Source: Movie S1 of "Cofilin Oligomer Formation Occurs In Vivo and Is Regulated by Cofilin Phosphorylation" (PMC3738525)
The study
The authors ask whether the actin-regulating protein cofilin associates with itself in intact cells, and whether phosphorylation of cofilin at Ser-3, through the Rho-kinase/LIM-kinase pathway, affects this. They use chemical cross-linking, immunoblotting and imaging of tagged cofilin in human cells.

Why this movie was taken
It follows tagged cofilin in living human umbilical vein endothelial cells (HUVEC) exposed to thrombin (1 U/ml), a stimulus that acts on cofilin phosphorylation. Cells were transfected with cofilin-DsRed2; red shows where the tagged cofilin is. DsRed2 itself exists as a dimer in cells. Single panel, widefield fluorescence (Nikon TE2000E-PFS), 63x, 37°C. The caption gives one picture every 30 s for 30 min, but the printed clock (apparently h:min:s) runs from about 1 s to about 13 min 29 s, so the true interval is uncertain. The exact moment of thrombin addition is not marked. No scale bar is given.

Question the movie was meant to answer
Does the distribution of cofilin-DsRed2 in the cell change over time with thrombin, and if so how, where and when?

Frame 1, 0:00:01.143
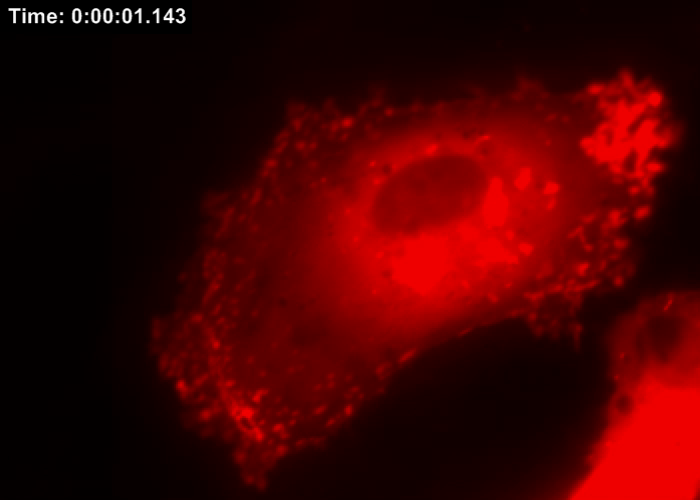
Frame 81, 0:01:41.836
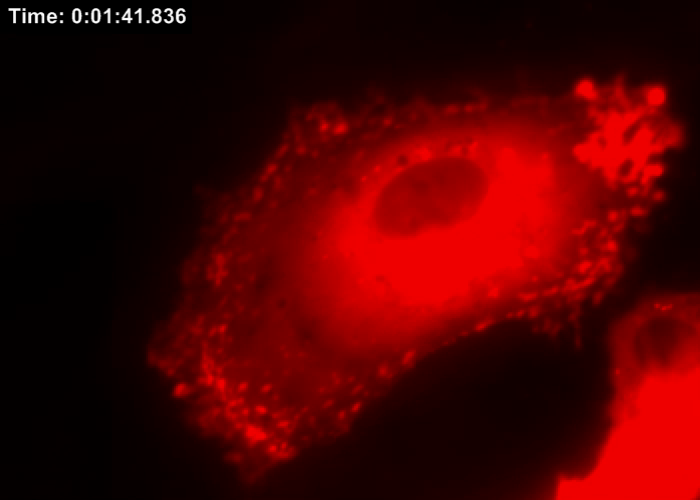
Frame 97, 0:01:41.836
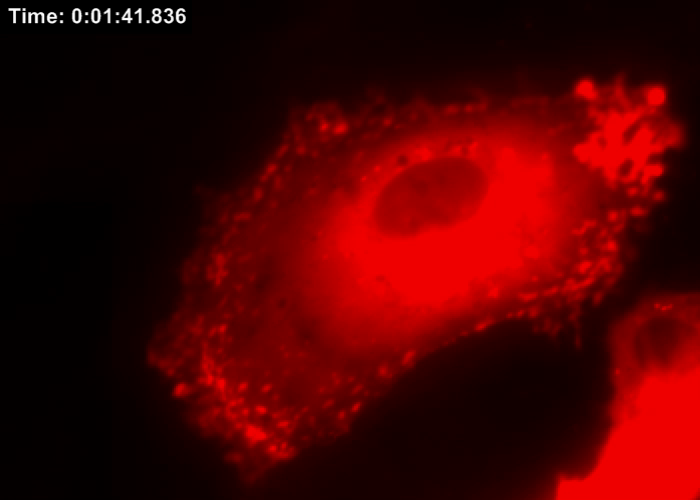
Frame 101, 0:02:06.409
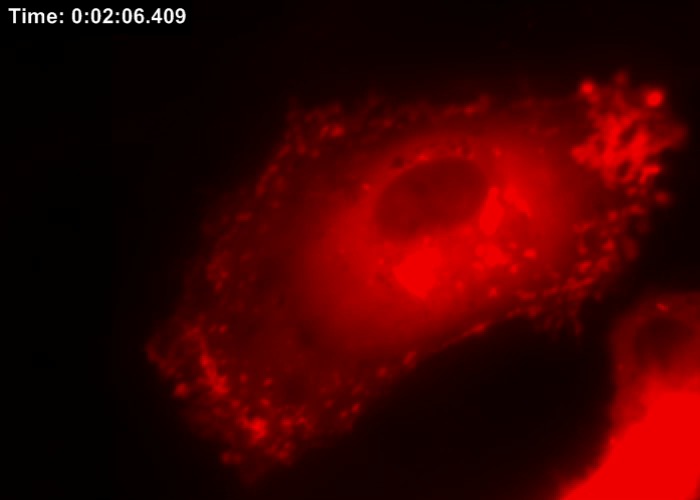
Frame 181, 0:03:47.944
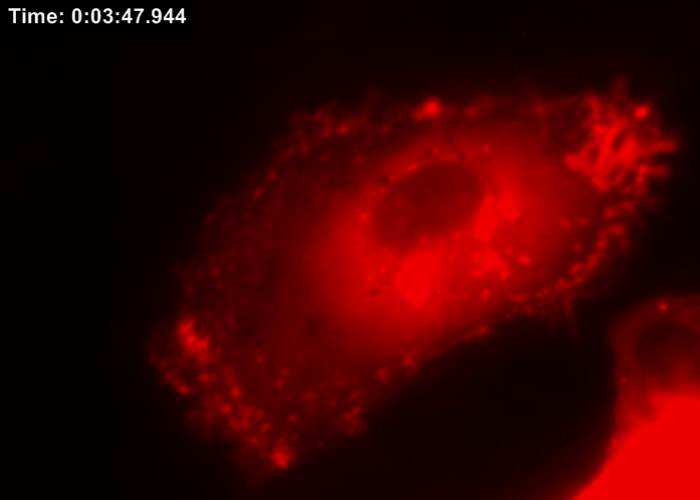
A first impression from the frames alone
The corner meshwork seems to travel inward throughout and become the rounded bodies beside the nucleus. The meshwork creeps toward the cell centre before the disturbance. The frames suggest its remnant keeps moving the same way as it shrinks: separate beads at 8:48-10:10, then rounded cofilin-rich bodies from about 11:00 that occupy nearly the place where the last beads were. The notes treated the loss of the meshwork and the appearance of the bodies as separate events. Inference: one cofilin-rich actin assembly or fold system may be carried inward by cortical flow and rounded up, rather than dissolving while unrelated blebs form. A flow that continues through the disturbance would mean it does not depend on the stimulus.

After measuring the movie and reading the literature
Cofilin meshwork flows inward, leaving only one remnant
In one blood-vessel cell, a bright cofilin-rich meshwork at a corner kept moving toward the nucleus while most of it faded, and its last piece lines up with one of the three rounded bodies later followed back from beside the nucleus, not with the other two.

What could not be tested comes first: there is one movie, one cell and one meshwork, with no untreated recording and no actin, myosin or membrane marker. Cause and generality are therefore open.

The first reader proposed that the bright corner meshwork of a thrombin-treated endothelial cell travels toward the nucleus and becomes the rounded bodies there. The travel holds. The conversion holds for one of three bodies.

The file contains 33 real exposures. The mesh moved toward the nucleus in 30 of 30 analysed steps; two steps around a whole-image jump were left out. Measured in the image it slowed by about half late on; relative to the nucleus it stayed near 1.5 pixels per exposure. Other parts of the cell did not share the motion, so stage drift is not the cause. A patch of the neighbouring rim did move with the mesh early and late, separating only around exposures 18-23, so a shift of the whole right side remains a serious rival, although the cell edge there is static after exposure 19.

A kymograph shows the inner edge of the mesh as one continuous line ending beside the nucleus, while the outer part moves and fades near exposure 25. Following the final bodies backward, the upper one lies in the mesh at exposures 22 and 24 under all five flow settings and three thresholds (78-100% of points), less securely at exposure 20 (16-100%). The lower and left bodies had no points in the mesh in any of 45 tests each. None of 90 comparison patches reached 90%. Peak-by-peak linking did not carry any single bead through to the upper body, so this is continuity of a cluster, not of a bead. The change from fine beads to a rounder shape is seen, but a height change is not excluded.

Fading and transport thus occur together: most of the mesh is lost, and an inner piece arrives beside the nucleus. That actomyosin carries it is inference. Independence from thrombin is unsupported, since the caption says cells were stimulated and then observed.

The source paper reports that aggregates 'completely dissolved' and shows single stills in Fig 6A; Figs 5, 8 and S3 hold blots and a model. The nearest paper opened, PMC4320108, shows actin fibres moving centrally in the same cell type at baseline and about twice as fast early in thrombin. What remains new is one example of a cofilin-rich mesh that thins as it moves and leaves one remnant: a modest correction to how this movie is read.

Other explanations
Fades in place with unrelated bodies (the stated refutation). For: 2 of 3 bodies trace outside the mesh in 45/45 tests each, and the outer mesh fades. Against: it fades while moving, and the upper body overlaps the mesh at u22-24 under every setting. As the full account: 0.15.
Stage drift. Against: regions move differently. It plausibly explains the u16-18 jump. As cause of the sustained motion: 0.03.
The right side of the cell shifting or retracting as a unit. For: the mid-rim patch moves with the mesh in u0-16 and u23-32; a fixed-threshold edge moves 664 to 638. Against: the gradient edge is static after u19, and u18-23 separates mesh and rim. As main cause: 0.25.
Focus or height overlap making beads look round. For: widefield, focus event at u17-18, imperfect size measure. Against: rim clump size stable after u20. For the rounding only: 0.35.
Dorsal folds, ruffles or macropinosomes moving inward. No marker to test; not excluded. 0.25.

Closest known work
Nearest opened: PMC4320108 (passages). GFP-actin in HUVEC: cortical actin fibres move toward the cell centre at about 0.1 um/min at baseline and about twice as fast in the first 10 min of thrombin. Same: cell type, stimulus, peripheral-to-central motion. Different: fibres rather than cofilin-DsRed2 clumps, and no surviving remnant described in the passages read. Left as new: one example of a cofilin-rich mesh thinning while it moves inward, with one surviving piece beside the nucleus. No micron scale here, so speeds cannot be compared.
PMC3738525 (source, opened): same movie; dissolution only.
PMC3877059 (opened in passages): overexpressed tagged wild-type cofilin and photostress make spontaneous rods; half-life about 47 min after the inducer is removed. Neurons and rods; no inward transport in the passages read.
PMC4714978 (abstract opening only): arcs fuse during centripetal flow; a lead.
PMC8355319 (abstract opening only): ruffles become macropinosomes; a lead for the fold rival.

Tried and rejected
Chained small-window template matching gave high correlations for every body and even led the left body back to the mesh's inner side by u14; it does not discriminate and was replaced by dense flow with a mesh mask. Local-peak linking gave broken tracks: one from the mesh at u0 (584,142) ended at (531,179), not on the upper body, and the upper body's own peak track begins only at u27, so single-bead identity through u24-27 is not established. Lower-right flow tracks are unreliable before u18 (forward-backward error 5-12 px at u10-u0), so origins are claimed for u22-24 only, u18-20 being weaker. The fixed-threshold edge was replaced by the gradient edge, which itself is noisy before u16 (rows 140-165: 660-689), so a fixed edge early on is not claimed. Intensities are not protein amounts, because of clipping and gain or focus steps at u4-5, u15, u17-18. No conversion to microns. Late left-edge gradients jumped and were dropped.

